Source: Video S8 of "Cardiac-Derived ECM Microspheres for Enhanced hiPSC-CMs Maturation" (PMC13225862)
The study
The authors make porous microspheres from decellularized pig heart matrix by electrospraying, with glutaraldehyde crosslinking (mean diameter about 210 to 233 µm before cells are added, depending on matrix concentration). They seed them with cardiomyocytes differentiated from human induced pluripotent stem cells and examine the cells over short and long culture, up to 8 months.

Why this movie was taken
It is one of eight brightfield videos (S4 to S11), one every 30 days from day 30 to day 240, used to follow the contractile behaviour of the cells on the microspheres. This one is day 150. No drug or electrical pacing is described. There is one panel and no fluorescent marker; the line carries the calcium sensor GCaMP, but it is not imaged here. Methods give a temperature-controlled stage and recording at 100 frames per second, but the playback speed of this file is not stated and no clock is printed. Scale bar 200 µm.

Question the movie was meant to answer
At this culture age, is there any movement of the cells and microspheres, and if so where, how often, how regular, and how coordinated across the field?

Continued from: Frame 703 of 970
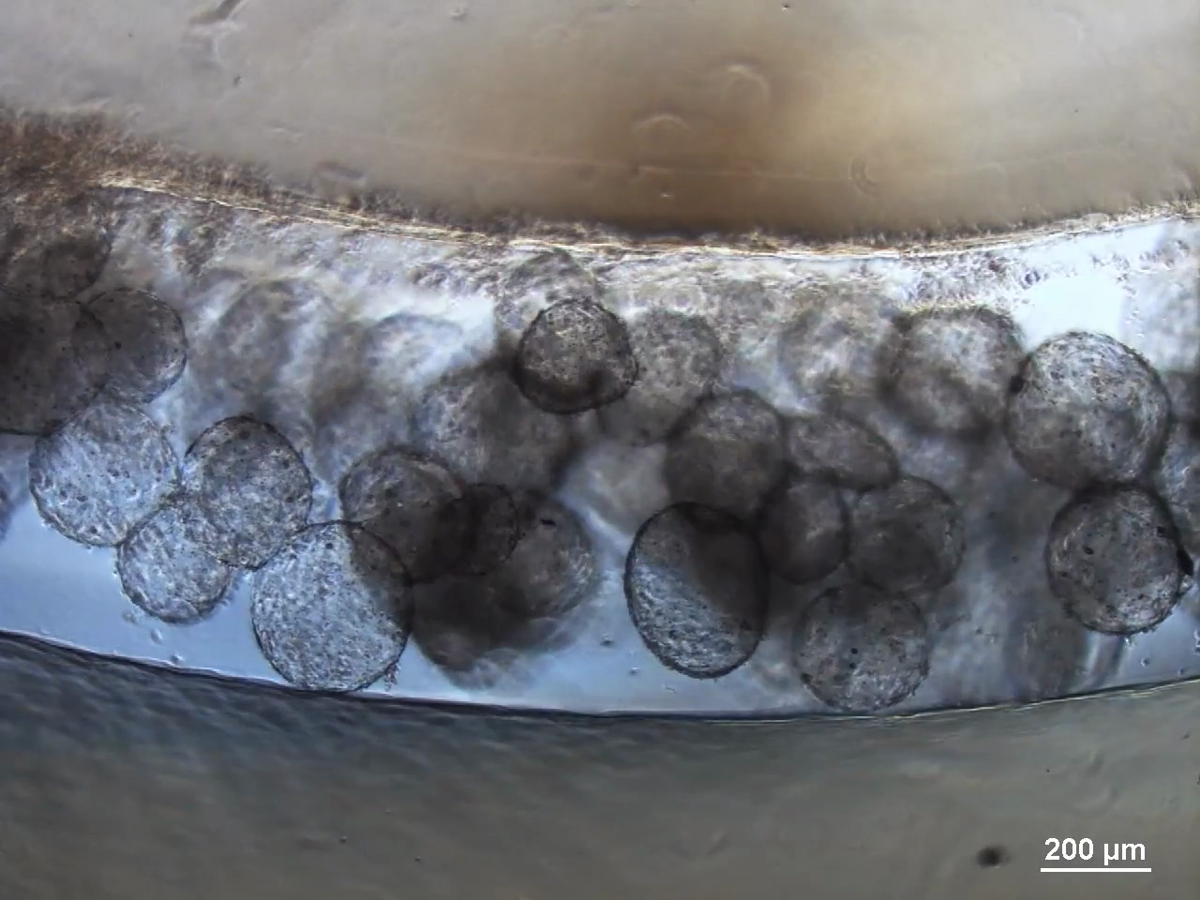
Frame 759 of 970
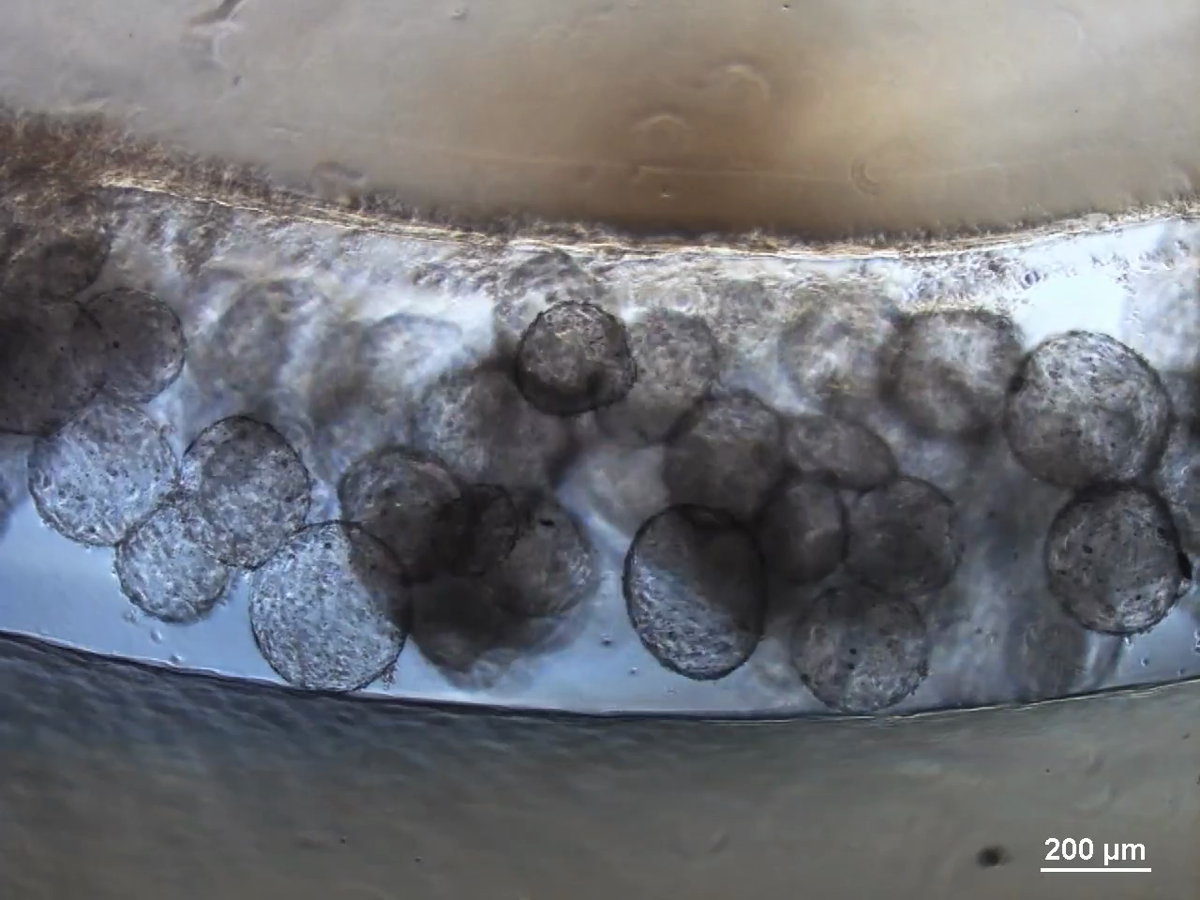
The far right again runs ahead of the centre. Its cardiomyocytes contract alone near frames 723 and 749, about 25 frames apart, pulling the beads about 10 µm while the central beads rest. The centre fires near 730 and 757. The first of these, about six frames after a right-hand beat, evokes no right-hand response, as in earlier refractory pairs.

In the beat near 730 the small upper bead is close to its furthest at 729, about 30 to 35 µm inward at 731 and relaxing, and home by 735. The large oval bead reaches 55 µm and is still about 27 µm out at 731, lagging as before. The speckled lower-cluster bead shifts with the pull, and the bead behind the upper one follows partway.

All central beads are at rest at 755, fully contracted at 757, with the oval bead about 63 µm out, and only 6 to 9 µm inward at 759. Nearly the whole stroke therefore takes place within four frames, and 759 shows its tail. Central intervals are about 30 and 28 frames, slightly longer than early in the recording.

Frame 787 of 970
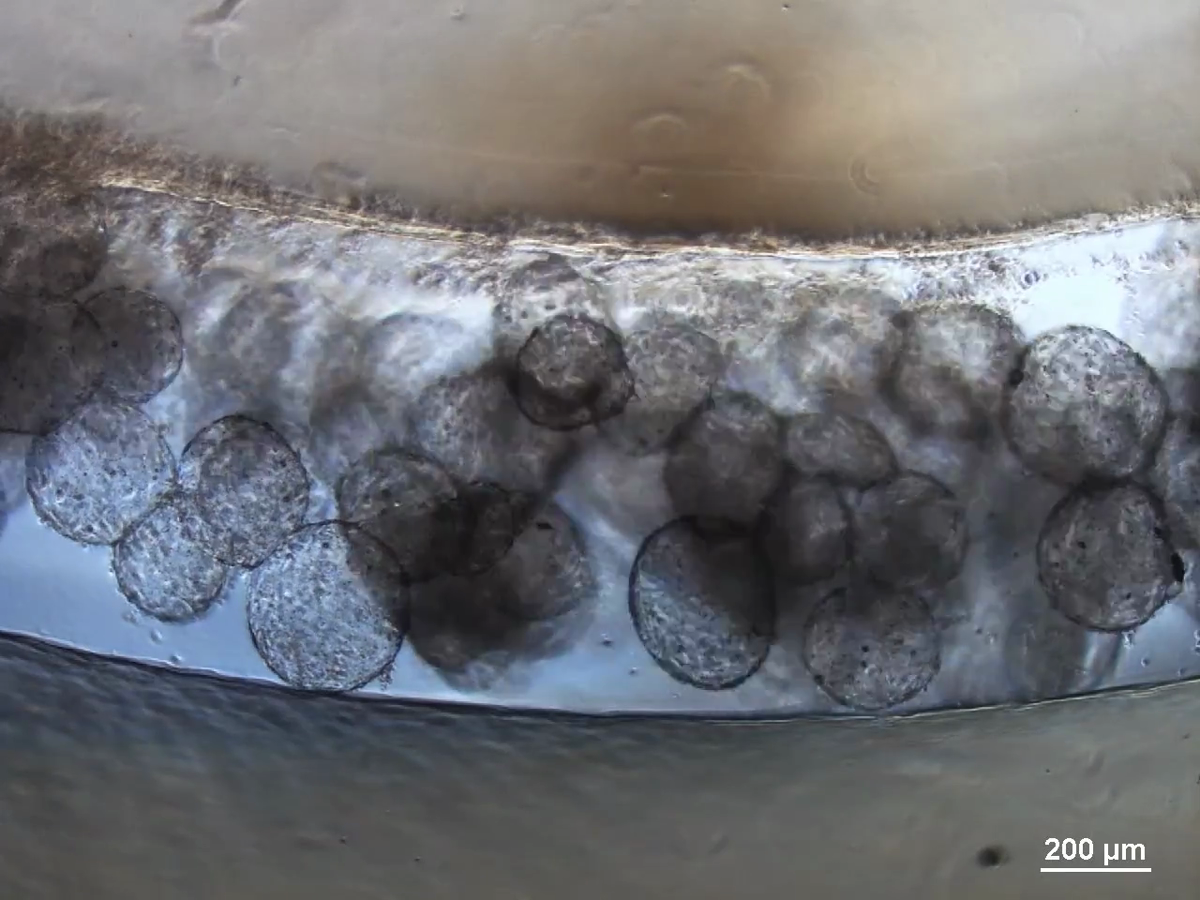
The far-right cardiomyocytes respond to the centre after a late recovery. Near frame 761 their beads are pulled about 8 to 10 µm, some four frames after the central beat near 757 and only about 12 after their own previous contraction. The response comes later than usual and is weak, as expected of incompletely recovered tissue.

All beads then rest from about 765 through 783. The centre fires near 786: at 785 the large oval bead is 58 µm inward and the upper bead is near its furthest, and at 787 both are about 25 to 30 µm out and relaxing. The far-right pair is at rest at 785 and pulled 12 to 16 µm at 787, so the right follows the centre by about one and a half frames now that it has had a full rest. The shorter delay after longer recovery suggests conducted activation rather than a fixed mechanical lag.

The lower bead between the oval one and the far-right pair shifts about 20 µm toward that pair at 787, as at 371, while the pair moves the opposite way. That convergence suggests shortening tissue between them. The central interval is about 28 frames.

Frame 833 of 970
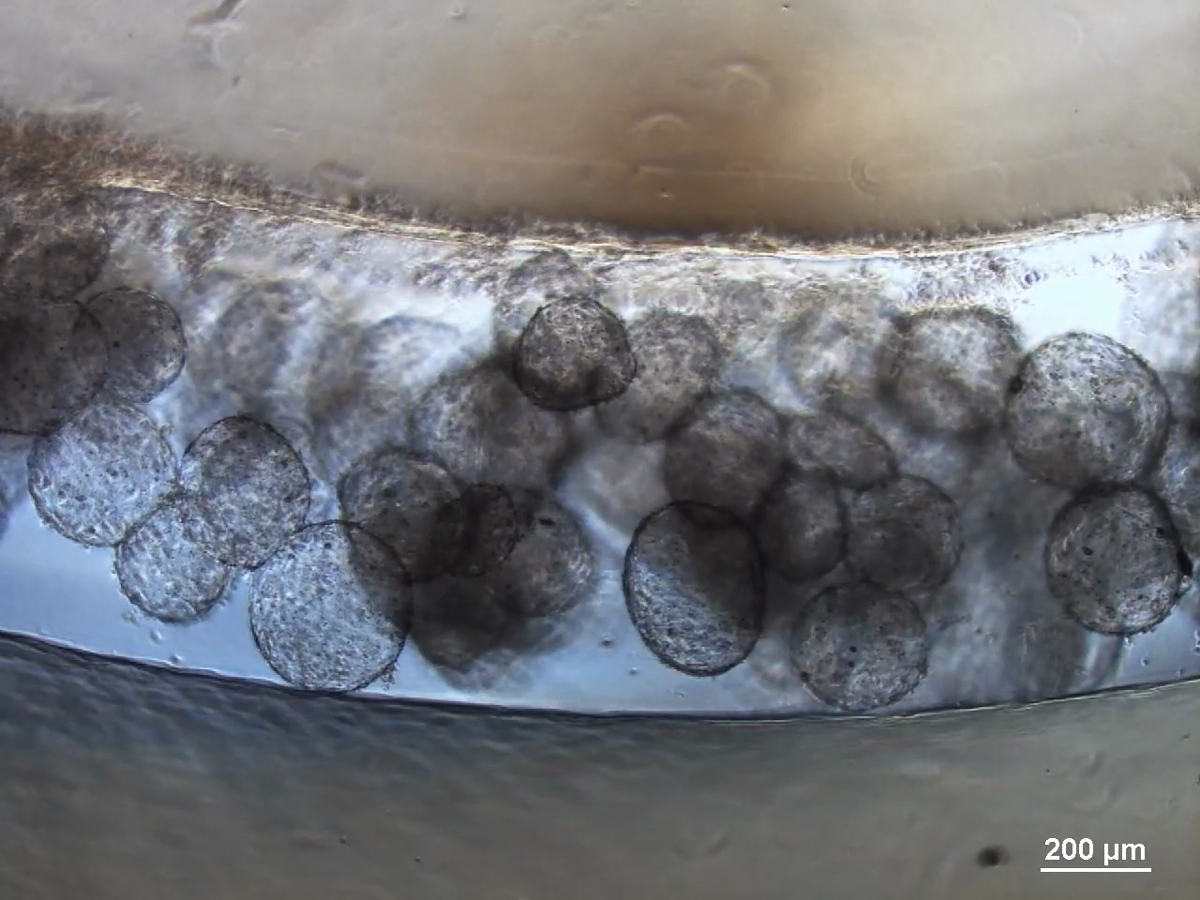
The central cardiomyocytes fire one brief, shared beat, then stay relaxed until about when the next is due. The small upper bead is at rest through frame 811, about 50 to 60 µm inward by 812 to 813 and still being pulled, about 25 µm out and relaxing at 815 and essentially home by 819. The large oval bead follows by about 34 µm, then about 22 µm; the true peak falls between the samples. The small lower-cluster bead jumps upward and is largely restored by 815, so that part of the tissue recovers sooner.

Frame 815 closely resembles 787, 28 frames earlier, which supports a steady spontaneous rhythm in this stretch. The far-right pair is at rest at 813 and strongly pulled, by 15 to 20 µm, at 815, so the right follows the centre by one to two frames, as it did near 786. A full rest of about 27 frames preceded this, so its cells were recovered. Because the pull appears while the central beads are already returning, it probably reflects the right-hand cells' own contraction, triggered from the centre, and not passive tugging.

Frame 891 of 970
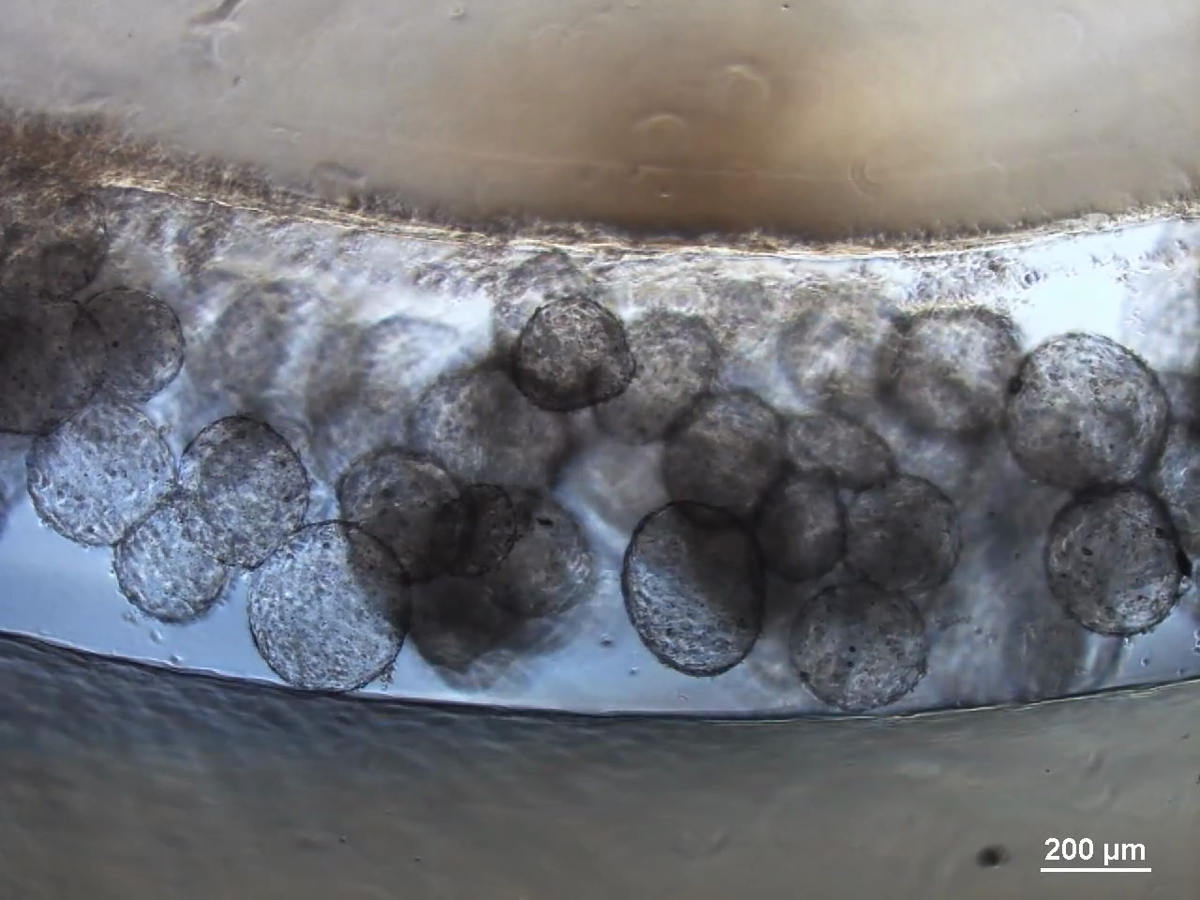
The central cardiomyocytes fire twice, near frames 843 and 875, and the far right behaves differently each time. It follows the first beat by about two frames with a large pull of 20 to 25 µm at 845. It then fires alone near 871, by about 12 µm, while the central beads are at rest, and shows no response to the central beat four frames later. The long central interval of about 32 frames probably let the right-hand pacemaker reach threshold first, leaving its cells refractory.

The second central beat is caught starting and relaxing. The small upper bead is home through 871, about 15 to 18 µm inward at 873, near its full stroke at 875, about 25 µm out at 877 and nearly home by 881. The large oval bead is about 8 µm out at 873, 63 at 875 and 21 at 877. It is thus relatively less displaced than the upper bead during shortening and relatively more during relaxation, so it lags by about a frame, through delayed activation or slack in passive links. The small lower-cluster bead moves upward as shortening begins.

Central intervals of about 29 and 32 frames indicate a slight slowing.

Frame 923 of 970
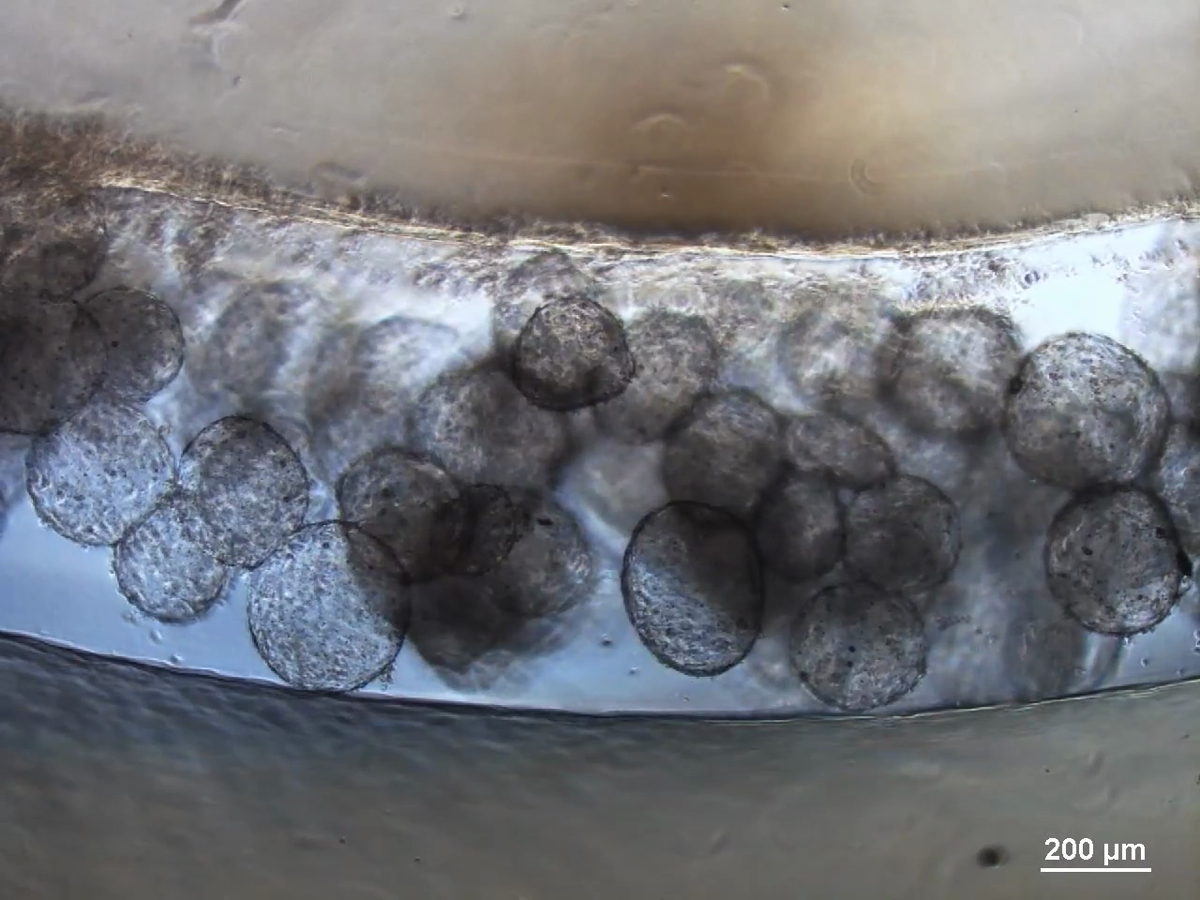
The far-right cardiomyocytes contract twice around a single central beat. They fire alone near frame 895, pulling their beads about 14 µm while the central tissue is at rest. The centre then delivers a full beat near 905, with the large oval bead about 63 µm inward and the small upper bead about 90 µm, and by 907 both are within about 10 µm of home. The right-hand pair contracts again at 907 to 909, about three frames after the centre, by roughly 10 µm.

This pair of right-hand beats, about 14 frames apart, shows both kinds of activity in one cycle: a spontaneous beat, then one evoked by the centre. The gap of about ten frames between the right-hand beat and the central one was evidently long enough for recovery, unlike the four frames near 875. The delay is longer than the one and a half to two frames seen after full rests, consistent with slower activation of partly recovered cells.

The central interval is about 30 frames. All the tissue is relaxed by 923, before the next expected beat.

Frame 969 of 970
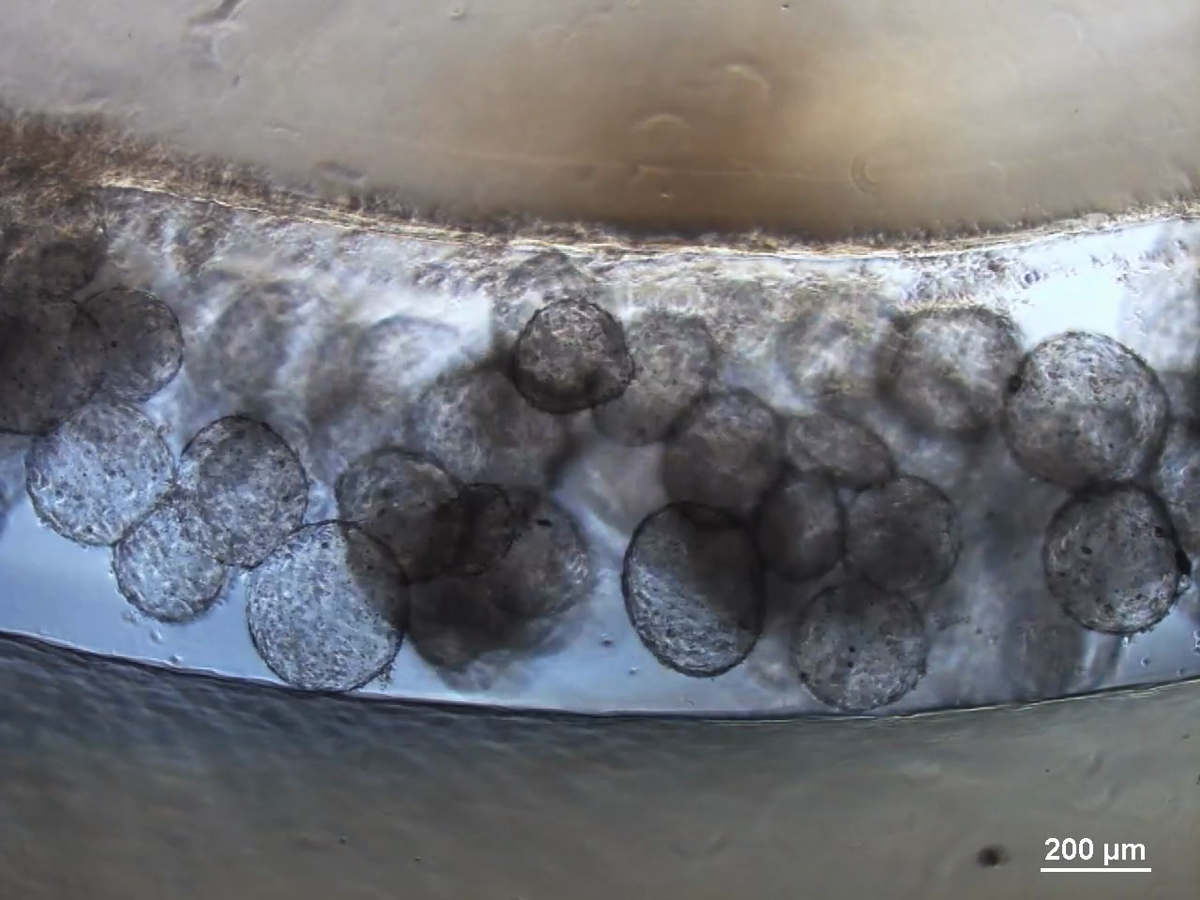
The central cardiomyocytes close the movie with two more strong shared beats, near frames 934 and 964. In the last, the small upper bead is at rest through 961 or 962, lies about 90 µm inward at 965 and is within a few µm of home by 969. The large oval bead swings about 60 µm the same way, and the small lower-cluster bead moves up to meet them. Strokes as large as those at the start rule out obvious fatigue over the recording. The bead behind the upper one is again exposed and follows by only about 30 µm.

The far-right pair follows each central beat by about two frames, with pulls of roughly 18 to 24 µm at 935 and 967, and starts none of its own in this stretch. After nearly a full cycle of rest its cells are recovered, so the centre leads.

From 814 to 964 the central intervals average about 30 frames, against roughly 25 to 27 at the start, so firing has slowed slightly, though re-timing could contribute. Overall, this day-150 tissue beats repeatedly with modest drift, moving together in the centre, while the far right alternates between its own rhythm and following. Mechanical linkage is well supported; electrical coupling is suggested by the timing but cannot be established in brightfield.

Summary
Cardiomyocytes bridging crosslinked heart-matrix beads fire spontaneously. Calcium release would shorten the myofilaments, and reuptake plus elastic recoil would return the tissue to rest; only the mechanical result is visible here. The central cluster beats 35 times, from about frame 16 to 964. The upper and large oval beads swing inward while a small lower bead rises to meet them. Each stroke lasts about 4 to 6 frames, with most shortening within two or three, followed by about 20 frames of near rest with slow recoil of a few µm. Whenever a frame falls near the peak, the oval bead is 60 to 65 µm out and the upper bead about 90 to 95 µm, from start to end, so there is no fatigue. Intervals average 28 frames, lengthening from about 26 at the start to about 30 at the end.

The far-right beads and their neighbours are a second beating region. They contract about 40 times, by roughly 7 to 25 µm, sometimes alone and sometimes just after the centre.

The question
Yes, the cells and beads move. Where: strongly in the centre and its left-hand neighbours, more weakly at the far right. How often: 35 central and about 40 right-hand beats in 970 frames. Regularity: central intervals run from about 25 to 32 frames (standard deviation 2, or 7%), with no long pause and slight slowing. Coordination: central beads share every beat, the oval one lagging the upper by about a frame. The far right follows 21 central beats by about 1.5 to 4 frames, nearly coincides with four, and fires 15 beats of its own (for example 83, 199, 451, 601, 895), so the field is only partly synchronized. The true rate is unknown. At 100 frames per second it would be about 215 per minute, improbably fast; real-time playback at 25 to 30 would give about 55 to 65. The day-120 and day-180 files repeat pictures for several frames, so frame counts are not a common clock.

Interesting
First, the far right behaves like a separate pacemaker that the centre can capture. Left alone it fires about every 24 frames. Central beats arriving 8 frames or less after a right-hand beat evoke nothing there (66, 205, 455, 480, 507, 533, 558, 587, 730, 875); those arriving 9 frames or more after it do, with the delay stretching to 3 to 4 frames when recovery was short (93, 233, 757, 905). That is how a refractory period would act, and it argues against passive tugging. No right-hand beat visibly captures the centre. Weak conduction is a likely reason: fibroblast bridges slow conduction between cardiomyocyte networks and let synchrony lapse and return (PMC3123623). Stretch triggering is not excluded, although mechanical pacing by a probe took about 15 minutes to establish (PMC5797104). Confidence in two initiation sites is high, in electrical coupling moderate. GCaMP imaging with a gap-junction blocker would test it.

Second, the bead mass creeps about 15 to 25 µm along the channel, while marks on the channel shift only about 5 µm the same way. The creep is added in steps across beats and partly undone by recoil between them, and none occurs before the first beat. Beating therefore probably ratchets or stretches weakly anchored tissue; steady flow fits less well. Stopping contraction with blebbistatin would test this.

Third, the bead behind the upper one follows by only about a third of its stroke despite its closeness, while moving beads keep their outlines. Force therefore probably travels unequally, through cell bridges of differing strength. Confidence is moderate. Staining for troponin and connexin-43, or cutting single bridges by laser, would test it.

